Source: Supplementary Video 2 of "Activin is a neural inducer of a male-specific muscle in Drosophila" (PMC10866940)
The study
The authors examine how a motoneuron and its target muscle interact during Drosophila pupal development. The muscle is the muscle of Lawrence (MOL), a male-specific dorsal longitudinal muscle of adult abdominal segment 5; its motoneuron is called the Mind neuron. They use live imaging, neural silencing and gene knockdown.

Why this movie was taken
It is part of the description of normal development, with no silencing or knockdown. Live male pupa, 1151-GAL4/Y; UAS-mCD8::GFP/13xLexAop2-6xmCherry-HA; fruP1-LexA/+. Green is membrane GFP in myoblasts and developing muscles; magenta is mCherry driven by fruP1-LexA, used to show the Mind neuron. Other magenta spots are not identified by the paper. Single two-colour confocal panel; the printed label gives the whole span, 24-44 hr APF (hours after puparium formation), and is not a running clock. The methods give 10-min intervals. A "MOL" arrow is printed in the last frame. No scale bar is visible in the supplied frames; orientation is not stated.

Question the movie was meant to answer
How do the Mind neuron's growing tip and the developing muscles behave and relate to each other over this period?

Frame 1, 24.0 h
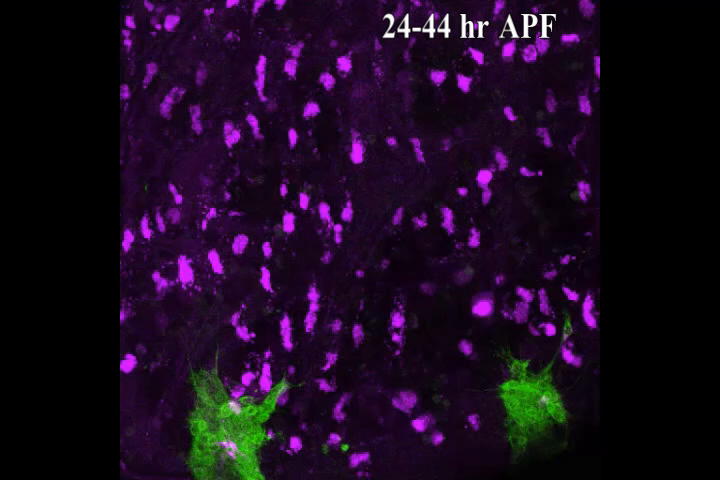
The muscle of Lawrence is a male-specific dorsal muscle of adult abdominal segment 5. Adult abdominal muscles are known to be built anew in the pupa: myoblasts that proliferated in contact with the nerves migrate from about 13 h APF along the dorsal nerve toward the midline, fuse (reported at 20–26 h) and group into parallel muscle precursors (PMC4095857). Male-specific muscles are known to need their innervation to form (PMC7190187); for the MOL this is the Mind neuron, which expresses the male products of fruitless. The movie follows normal development, asking whether nerve tip and myoblasts advance together, meet early or meet late.

At 24 h the muscle precursors are still clustered myoblasts. Membrane GFP outlines many rounded cells packed into two separate groups, with no elongated fibre between or beyond them. Both groups send out tapered extensions and fine filopodia-like processes, and one has a cell body on a long thin tether, suggesting that cells are beginning to explore or migrate outward.

The nerve ending is probably already among them. Deep in the larger group, the fruP1-LexA mCherry signal shows a compact star-shaped body with short processes, unlike the smooth bodies elsewhere and a good candidate for the Mind neuron's growing tip, although no axon can yet be followed to it. The many other mCherry bodies are unidentified and could be other cells or autofluorescent material.

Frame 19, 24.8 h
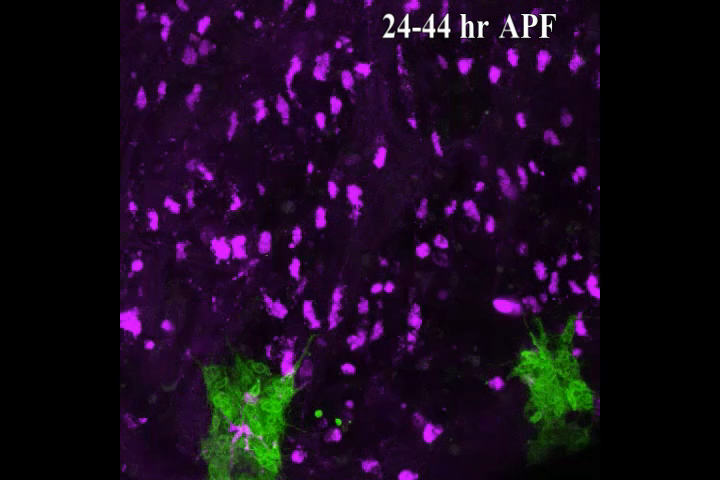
The Mind neuron's probable growing tip is lengthening its branches among the myoblasts, before any fibre exists. The star-shaped mCherry ending deep in the larger group has put out longer side branches running between the cell outlines, and a faint stalk now leaves it toward the rear, although an axon cannot yet be followed farther back.

The myoblasts are reshaping their leading edge: cells have filled the notch between the larger group's two horns, while one corner has sent out a longer, thinner process. In the smaller group, the tethered cell has drawn closer and two short extensions now project, so protrusion and retraction are both active. Net migration is unproven, since surrounding bodies shift along with the groups. Nerve and myoblasts advancing together is possible, but overlap alone cannot show adhesion or signalling.

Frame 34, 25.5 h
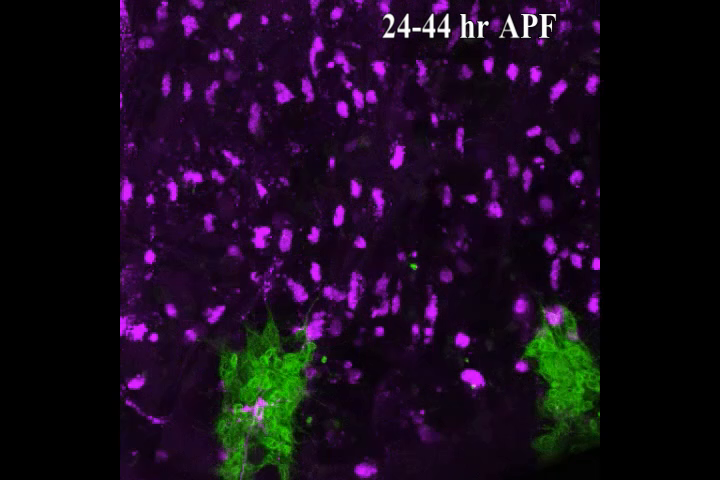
The larger myoblast group is extending its front while the nerve ending keeps its place inside it, which favours the two advancing together. A new pointed process has grown from the middle of the front, and the gap to the nearest row of mCherry bodies ahead has narrowed. Bodies beside the front moved the same way, so part of this is tissue movement, but the central process outran them about twofold. Such protrusions probably pull on the substrate ahead by actin assembly and adhesion.

The branched nerve ending spread sideways and then drew in again, as an exploring growth cone would. The thin process running from it toward the rear of the group has become clearer and is probably its axon.

The smaller group has filled in between its two extensions to make a broader front. Ahead of the larger group lies a beaded, forked mCherry thread, perhaps another neurite, now close to the new process; neither guidance nor contact is shown. No fibre has formed.

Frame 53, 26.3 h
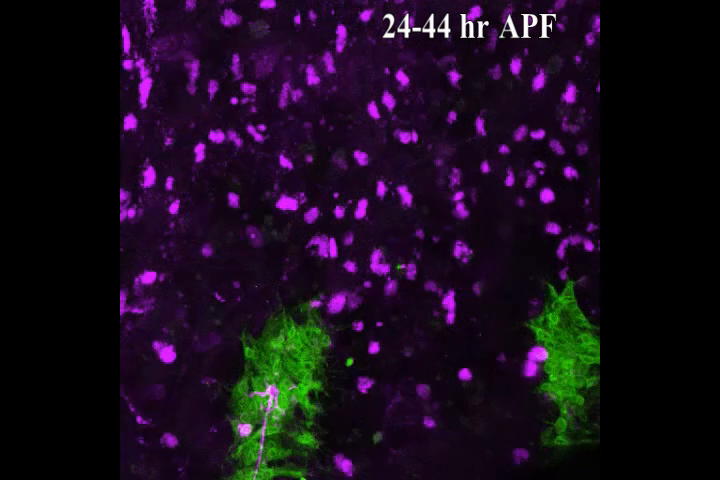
The larger myoblast group is testing and abandoning directions rather than simply pushing ahead. One front corner stretched into a long sideways process, then swung forward and shortened as the front filled into a blunter edge lined with short spikes. The cells probably retract protrusions that fail to gain stable adhesion. Bodies ahead shifted forward at least as far as this front, so little of its displacement can be called independent migration.

The nerve ending kept pace inside the group. Its mCherry-filled shaft is now continuous from the rear, strengthening its identity as an axon, though better focus could contribute. Side branches lengthened and shortened on both sides, but the ending stayed behind the leading cells. The beaded thread ahead faded from view, weakening my idea that it was a neurite guiding them.

The smaller group advanced more clearly, raising two sharp points while its rear thinned into a narrow trail of cells. No fibre has formed.

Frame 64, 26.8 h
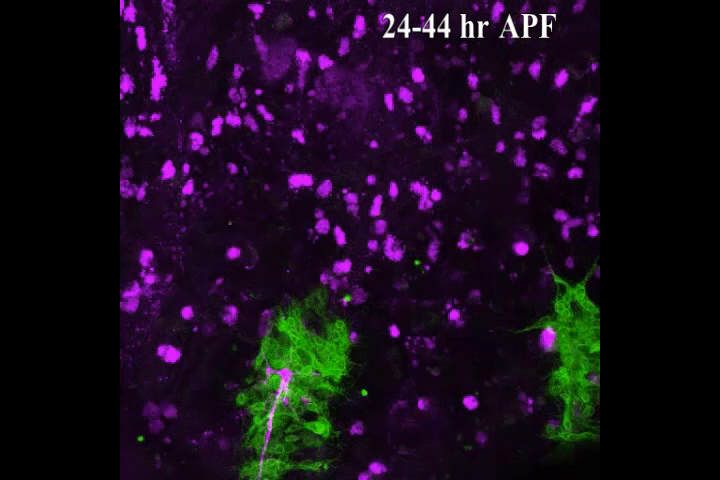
The smaller myoblast group is now reaching out in several directions while its rear hardly moves, so it is stretching more than travelling. Its two front points thinned into long, diverging processes, and late in the interval a short flank spike lengthened into a thin arm toward the larger group. Such fine protrusions probably probe for adhesion sites or other cells; no contact is visible.

The larger group extended a front-corner process, lost it, and ended with a broader, blunter front of distinct rounded cells. Behind, gaps opened between cells still joined by membrane bridges. The Mind neuron's ending moved forward with the group, staying behind its leading cells. It withdrew its rear-pointing branches, briefly became compact, then sent thin side branches from a thicker-looking shaft, consistent with continued growth-cone exploration.

Many mCherry bodies ahead again shifted together, but one round body apparently moved backward. Earlier notes treated such bodies as tissue landmarks; some are probably motile cells, perhaps hemocytes. No fibre has formed.

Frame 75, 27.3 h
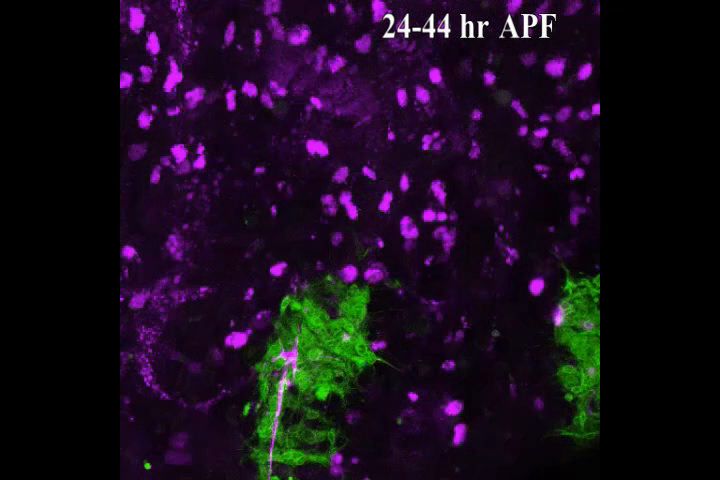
Both myoblast groups keep swapping protrusions while they are carried along with the surrounding tissue. The smaller group's flank arm retracted early without visibly meeting the larger group, and its forked front then became blunter with one fine process left, although its far side has partly drifted out of view. The larger group raised bristles along the facing flank, one lengthening into a sharp spike. These reversals fit actin-based probing that has not found stable adhesion.

The Mind neuron's ending stays behind the leading cells but has sent a thin branch forward between them, alongside its side branches. This probably lets the growth cone explore myoblast membranes, though contact is not resolved. The nerve tip moved forward about as far as the mCherry bodies ahead, so drift could explain its advance, whereas the myoblast front went somewhat farther than either, a hint of active spreading.

At the rear, myoblasts span the gaps as slender transverse bridges, so the group is loosening there without breaking up. These are not recognisable fibres.

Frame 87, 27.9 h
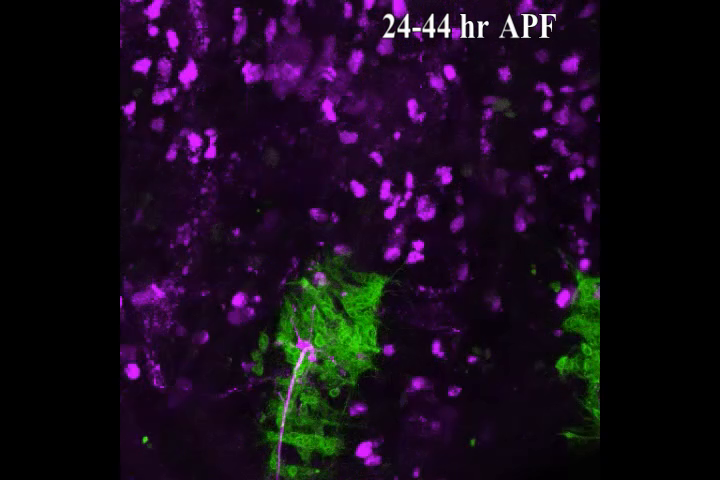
The Mind neuron's growing tip is now probing mainly forward, while the myoblasts around it take on more elongated shapes. The ending first sent a long branch sideways, then shortened its lateral branches, and now holds two slender processes pointing toward the front. Selective stabilisation of branches on myoblast membranes could produce this bias, but adhesion cannot be seen. Its core advanced somewhat less than the leading myoblasts, so the two travel together without a fixed spacing.

In the larger group, narrow, obliquely aligned cell outlines have appeared near the front. This may be polarisation for migration or early alignment for fusion; no fusion or fibre is visible. The earlier flank spike vanished quickly, while the opposite end of probing activity, the leading corner, drew out into a point with fine filopodia. A few rounded cells lie just off the other flank.

Tissue drift alone looks too simple: mCherry bodies straight ahead moved far forward, whereas some near the smaller group barely moved. The smaller group is partly leaving view, so its narrowing is uninterpretable.

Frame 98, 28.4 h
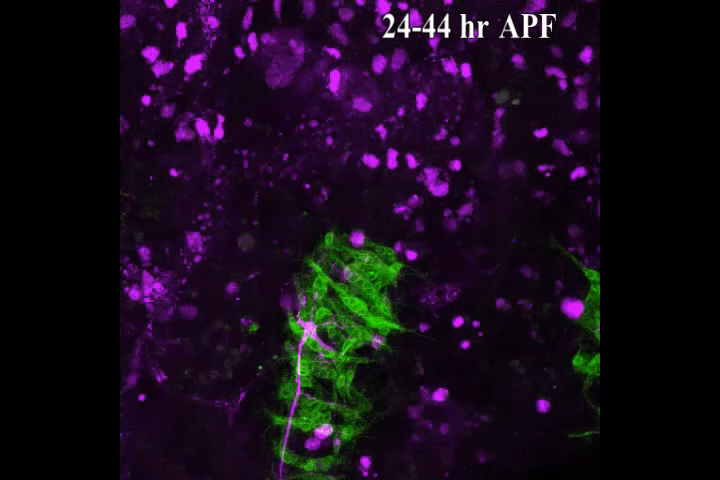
Myoblasts in the larger group are becoming spindle-shaped and lining up obliquely, strengthening the earlier hint of polarisation. One slender cell now ends in a sharp process beyond the flank. Aligned, bipolar myoblasts commonly precede fusion in other muscles, but membranes still appear to separate the cells here, so no fibre is evident.

The Mind neuron's growing tip no longer favours the forward direction. Its two forward processes still reach ahead but have become thinner and beaded, while it has added sideways branches and one stout branch directed backward and sideways, which persisted through most of the interval and makes the tip star-shaped. It probably samples myoblasts on several sides before choosing stable partners. Its core moved forward only about half as far as the leading myoblasts, and slightly less than the mCherry bodies ahead. Drift could therefore carry the tip, while the myoblast front is moving faster than the tissue ahead of it.

Behind the tip, gaps between myoblasts widened and then partly filled. A rounded mCherry cell moved sideways to overlie the rear gap, against the general drift, so it is probably a motile cell such as a hemocyte.

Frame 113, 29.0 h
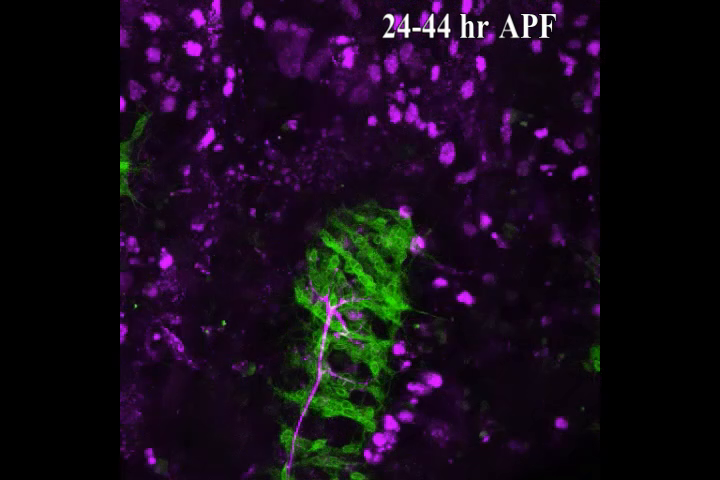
The Mind neuron is starting to branch along its shaft as well as at its tip, so its arbor is spreading among the myoblasts. At the growing tip, a sideways branch lengthened to a swollen end, then shortened and was remodelled, while the stout backward branch persisted and grew a tuft of fine twigs. Farther back, a thin process that was faint at 28.4 h now clearly joins the axon and follows a myoblast bridge. Branches lying along cells may be stabilised by adhesion, though contact is unresolved.

Ahead of the tip, myoblasts now form several parallel oblique rows, extending the earlier alignment; cell outlines persist, so fusion is not evident. Behind it, rounded gaps between transverse bridges give a ladder-like lattice. The rounded mCherry cell over the rear gap moved out to the flank, where similar cells gathered, supporting hemocyte-like motility.

Front, tip and bodies ahead again shifted together. The smaller group has almost left view, while a third spiky GFP-positive group entered from the opposite side.

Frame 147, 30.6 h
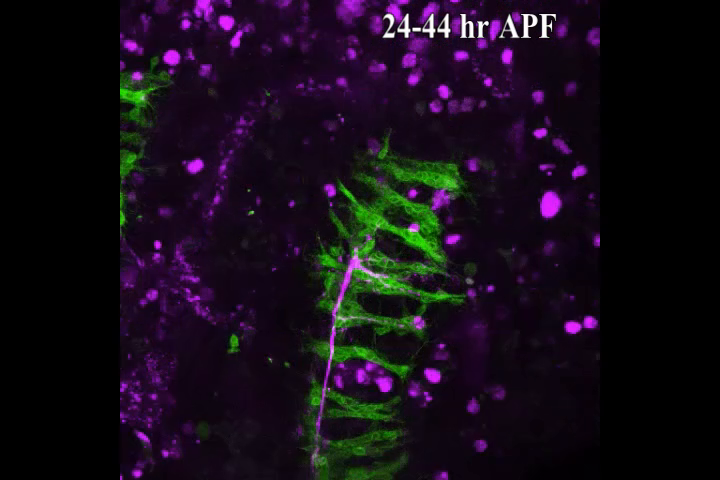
The larger myoblast group is splitting into separate muscle precursors. Gaps that began at the rear now reach nearly to the front, dividing the sheet into parallel bundles joined along one side, where the axon runs. I earlier read the rear gaps as loosening, but those bridges were probably early precursors. Cells within each bundle probably adhere more strongly to each other than to neighbouring bundles. Rounded outlines persist inside them, so the extent of fusion is unclear.

Bundle ends away from the axon taper, and one grew well past the flank behind fine filopodia. Developing muscles elsewhere extend this way toward tendon cells, though none is visible here.

The Mind neuron's tip extended a thick forward branch around 29.5–29.8 h, then lost most of it. Its backward-sideways branch and the shaft branch instead persist along separate bundles, consistent with selective stabilisation on muscle precursors. mCherry cells now occupy a rear gap; whether they help open it is unknown.

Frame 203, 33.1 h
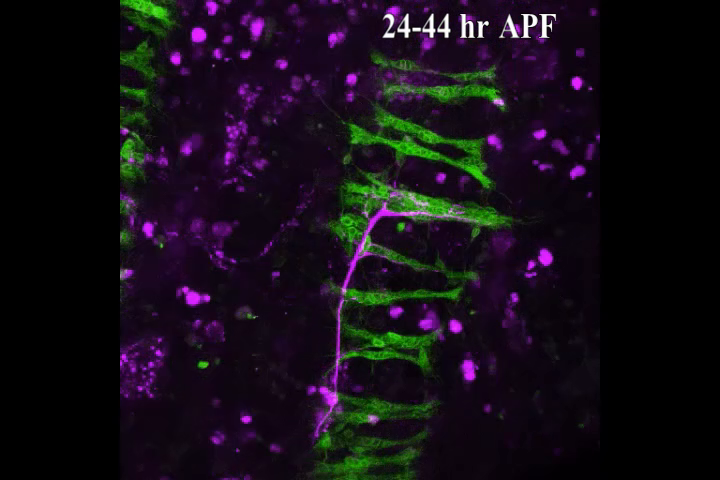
The Mind neuron is committing much of its arbor to one muscle precursor while the myoblast sheet finishes separating into parallel bundles. Its persistent sideways branch thickened and lengthened, so the axon now bends into it, while the forward spike shrank to thin twigs. This favours the idea that branches are stabilised on particular myoblasts, although synapses cannot be seen.

Around this branch, neighbouring strands drew together by about 31.8 h into an unusually broad bundle threaded by several mCherry branches. Its tip kept growing outward behind fine filopodia. It is a good MOL candidate, probably growing by recruitment and fusion, but fusion is unresolved. The slender bundle behind it still carries the shaft branch.

The front bundles separated, the foremost splitting in two by 33.1 h. They moved farther forward than the nerve tip, so the earlier joint advance no longer holds, whether through nerve anchoring or uneven tissue stretching. The neighbouring GFP-positive group also forms rungs, so bundling is not unique to this segment.

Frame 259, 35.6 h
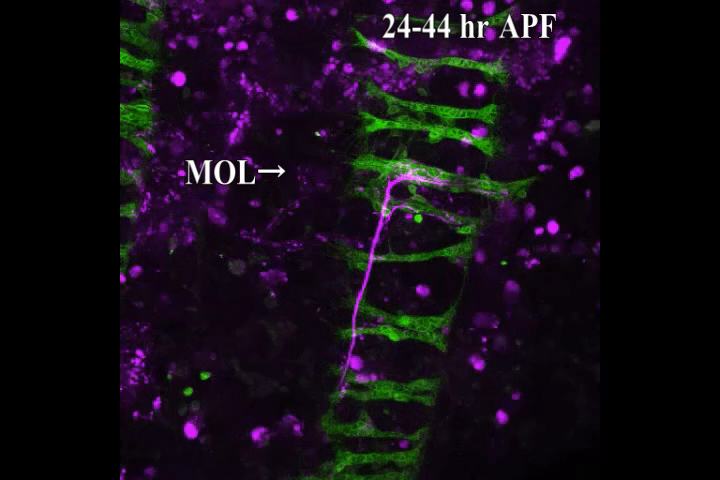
The Mind neuron has run its main branch along most of the muscle that the label now names the MOL, confirming the candidate of the last note. Its forward spike has gone, so the axon turns almost at a right angle into this broad bundle and splits into branches along the muscle's axis. By 33.7–34.9 h the main one covered roughly 85–90% of the distance from the turn to the muscle's far end. Outgrowth has probably given way to arborisation, though synapses cannot be seen.

The second branch persists on the slender neighbouring bundle, but the gap between its origin and the main turn has shortened and cells now bridge the two muscles. That bundle may be joining the MOL or just being drawn toward it, although its far end meets that of the next bundle behind. A faint branch on that next bundle became clearer around 34.3 h and has since weakened, consistent with pruning.

The MOL's far end projects beyond its neighbours and has lost its long filopodia, while other bundles now have flared ends aligned along a common edge, probably the start of tendon attachment. Cell outlines persist, leaving fusion unresolved. The MOL and front bundles again moved forward together, so nerve anchoring now looks less likely.

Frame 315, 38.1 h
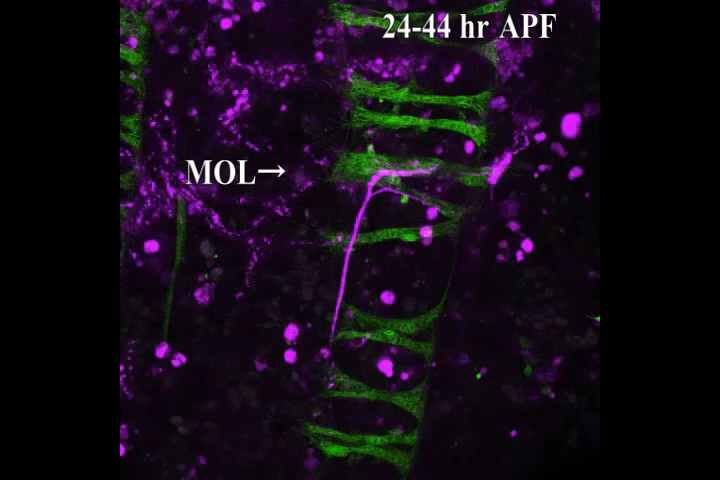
The Mind neuron's arbor keeps its span along the MOL while the muscle's far end draws in. Between 35.8 and 36.6 h the main branch looked interrupted about two-thirds of the way along, but the muscle's mCD8::GFP dipped at the same place while the far end stayed bright. By 36.9–37.5 h the branch again appeared as a nearly continuous process almost to the far end, the reach it already had at 34–35 h. It is interrupted there again at 38.1 h. Something covering the muscle, or a dip out of focus, explains these changes better than retraction and regrowth. A branch of this length would let one motoneuron supply much of the fibre, but synapses remain unseen.

The MOL's far end overshot its neighbours until 37.3 h, and now stops near their common edge, probably by shortening as it settles onto tendon cells. A bright, unidentified mCherry body with a beaded trail appeared at this end by 37.7 h.

Most bundles show smoother sides with fewer loosely attached cells, consistent with late recruitment or fusion. The slender bundle keeps its thin nerve branch and its shared far end with the next bundle behind, which weakens my idea that it was simply joining the MOL.

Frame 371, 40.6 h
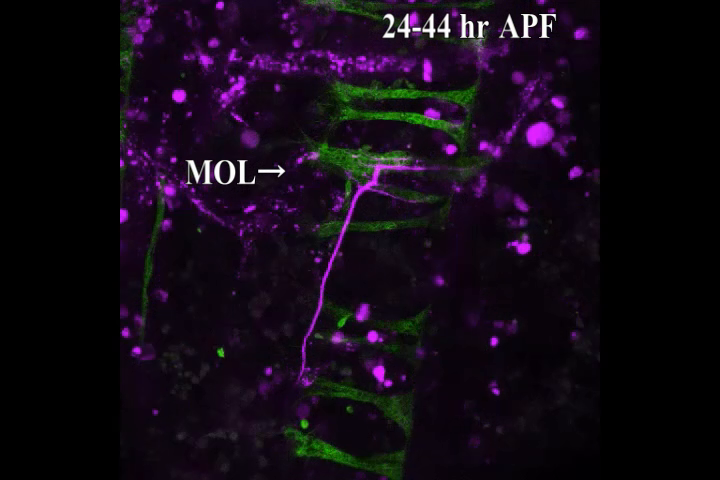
The Mind neuron is elaborating a stable arbor on the MOL rather than seeking new targets. Several roughly parallel mCherry branches have resolved along the muscle, some also running back toward its near end. A thin process is visible crossing the muscle's dim zone into the far half again by 40.2–40.6 h, so that stretch was probably obscured rather than lost. The axon's turn has become stepped, perhaps because muscle and nerve are being displaced together. The slender bundle keeps its nerve branch and remains distinct from the MOL.

The muscles still appear to be recruiting cells: loose GFP-positive cells lingered beside the foremost bundle, and some abut it by 40.6 h, although fusion itself is not visible. I treated persistent outlines as separate cells, but the single rows of dark ovals in the narrow bundles could equally be nuclei, which other work finds spaced evenly along these fibres, about eight to eleven in each (PMC4095857).

The MOL's near end still bears fine filopodia, so its attachment there is probably unfinished. The mCherry body at its far end shrank and broke up after 39.8 h; clearance or loss of focus could explain this.

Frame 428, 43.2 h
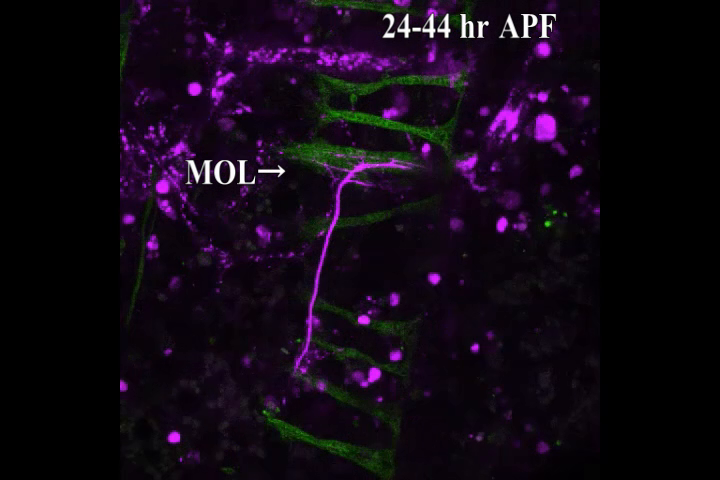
The slender bundle beside the MOL gives way at its far end and ceases to exist as a separate muscle. At 40.8 h it still reached the common far edge as a thinning strand, but by 41.0 h its distal half was gone, leaving a stub that shrank to weak mCD8::GFP by about 41.6 h. Its nerve branch shortened in the same step, leaving a thin mCherry thread beyond it and then a short branch close to the MOL. Loss within about 10 min suggests detachment and recoil, followed by fusion with the MOL or degeneration. The general fading of mCD8::GFP, through bleaching or falling driver activity, is too gradual to explain it.

The MOL's near end tapered and moved outward more than its neighbours shifted, so it is probably still working toward an attachment site. Its visible far end drew in by a similar amount, so the muscle changed position without clearly gaining length, although fading makes that end hard to place. Loose cells beside the foremost bundle disappeared, consistent with late incorporation.

The Mind neuron's axon lost its step and now curves smoothly into the MOL, perhaps as tension was redistributed. Its parallel branches persist, with fine ones running toward the near end. The distal branch fades where the muscle also dims, so retraction cannot be inferred.

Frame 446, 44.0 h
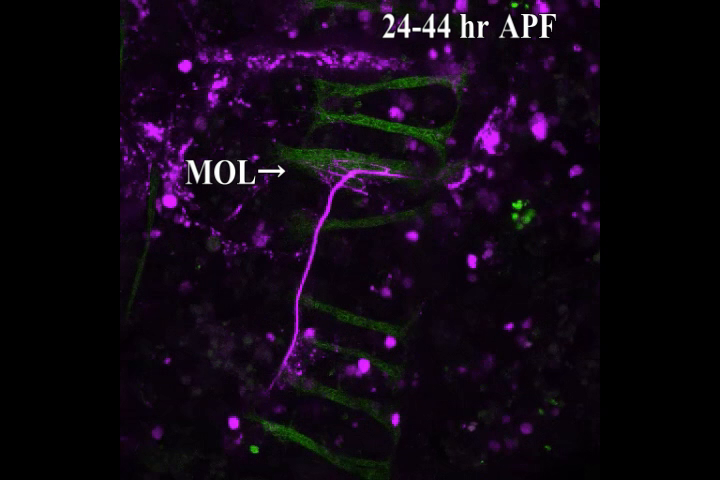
The Mind neuron is filling in its arbor on the MOL, with muscle and nerve otherwise settled. Over the near half of the muscle, fine mCherry branches now form a more crowded, partly crossing network around the parallel ones. This could be new branching, although better focus may reveal existing twigs. The axon leans more and shows a longer stretch toward its origin, but nearby muscles also shift, so growth is not needed to explain it.

Weak mCD8::GFP remains visible beyond the dark zone at the MOL's far end, so the muscle probably continues through it and the dimming is optical. Its near end moved only slightly, suggesting that its outward shift has slowed. The short branch beside the MOL persists, so the lost slender bundle's innervation has not simply been pruned away.

A cluster of GFP-filled round bodies moved toward the muscles, perhaps a hemocyte carrying engulfed debris. Overall, the nerve ending lay among myoblasts before bundles formed, and its arbor became concentrated on one of them as they separated.

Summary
The abdominal muscles form from myoblasts that already surround a nerve ending when recording starts. At 24 h the myoblasts were rounded and clustered, with the Mind neuron's probable star-shaped ending among them; by 26.3 h its axon was continuous. Until about 29 h, nerve tip and myoblast front moved forward together, each extending and retracting processes. Most of this was shared tissue movement: mCherry bodies ahead moved about nine-tenths as far as the front and at least as far as the nerve tip. Myoblasts became spindle-shaped and aligned from 27.9 h. Gaps spreading from the rear then divided the sheet into parallel bundles by 33 h, the time reported for other abdominal segments (PMC4095857). Meanwhile, the neuron lost its forward processes and kept sideways branches, the main one on the broad bundle labelled MOL, probably through selective stabilisation. By about 34 h this branch ran almost to the MOL's far end, and by 35.6 h the axon turned sharply into the muscle, while muscle ends began to align along a common edge, probably tendon sites. The arbor then gained finer parallel branches until 44 h without clearly extending its reach. A neighbouring slender bundle lost its distal half between 40.8 and 41.0 h. Fusion and synapses were not resolved.

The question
The growing tip and myoblasts advance together, with the tip inside the group behind its leading cells (24.0–29.0 h; clear at 26.8 and 29.0 h). Contact is therefore possible before any muscle is recognisable. As bundles separate, the tip stops extending forward and its arbor concentrates on the future MOL, spanning most of it by about 34 h (30.6–35.6 h), then elaborates there (35.6–44.0 h). The movie answers the spatial and temporal question clearly from about 26 h, but only partly overall. The initial meeting probably precedes the recording, tissue drift can account for the nerve tip's advance and most of the myoblasts', and overlap cannot prove adhesion. Whether the nerve instructs MOL formation, or the muscle guides the nerve, cannot be decided without perturbation.

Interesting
First, the slender bundle beside the MOL carried a nerve branch until 40.8 h and had lost its distal half by 41.0 h, its nerve branch shortening in the same step. It may have detached and then joined the MOL or degenerated. The loss is fairly certain, its cause is not. Photoconverting that bundle, with nuclear and caspase reporters, would distinguish these.

Second, the axon runs past several bundles without keeping a large arbor on them, and a faint branch behind the MOL weakened after 34.3 h. The companion recording of normal development (Movie S3) also shows a thin side branch near a neighbouring muscle that is no longer visible by about 45 h. This suggests selective stabilisation by target muscles. Confidence is moderate, because thin branches may be out of focus. Higher-resolution imaging with synaptic markers, or ablating the MOL precursor, could test it.

Third, bundles separated by gaps opening progressively from the rear (26.8–33.1 h), and mCherry cells occupied one gap. Differential adhesion or tension could drive splitting; a role for these cells is speculative. Laser cuts, adhesion-gene knockdown, and hemocyte labelling and ablation would test these ideas.

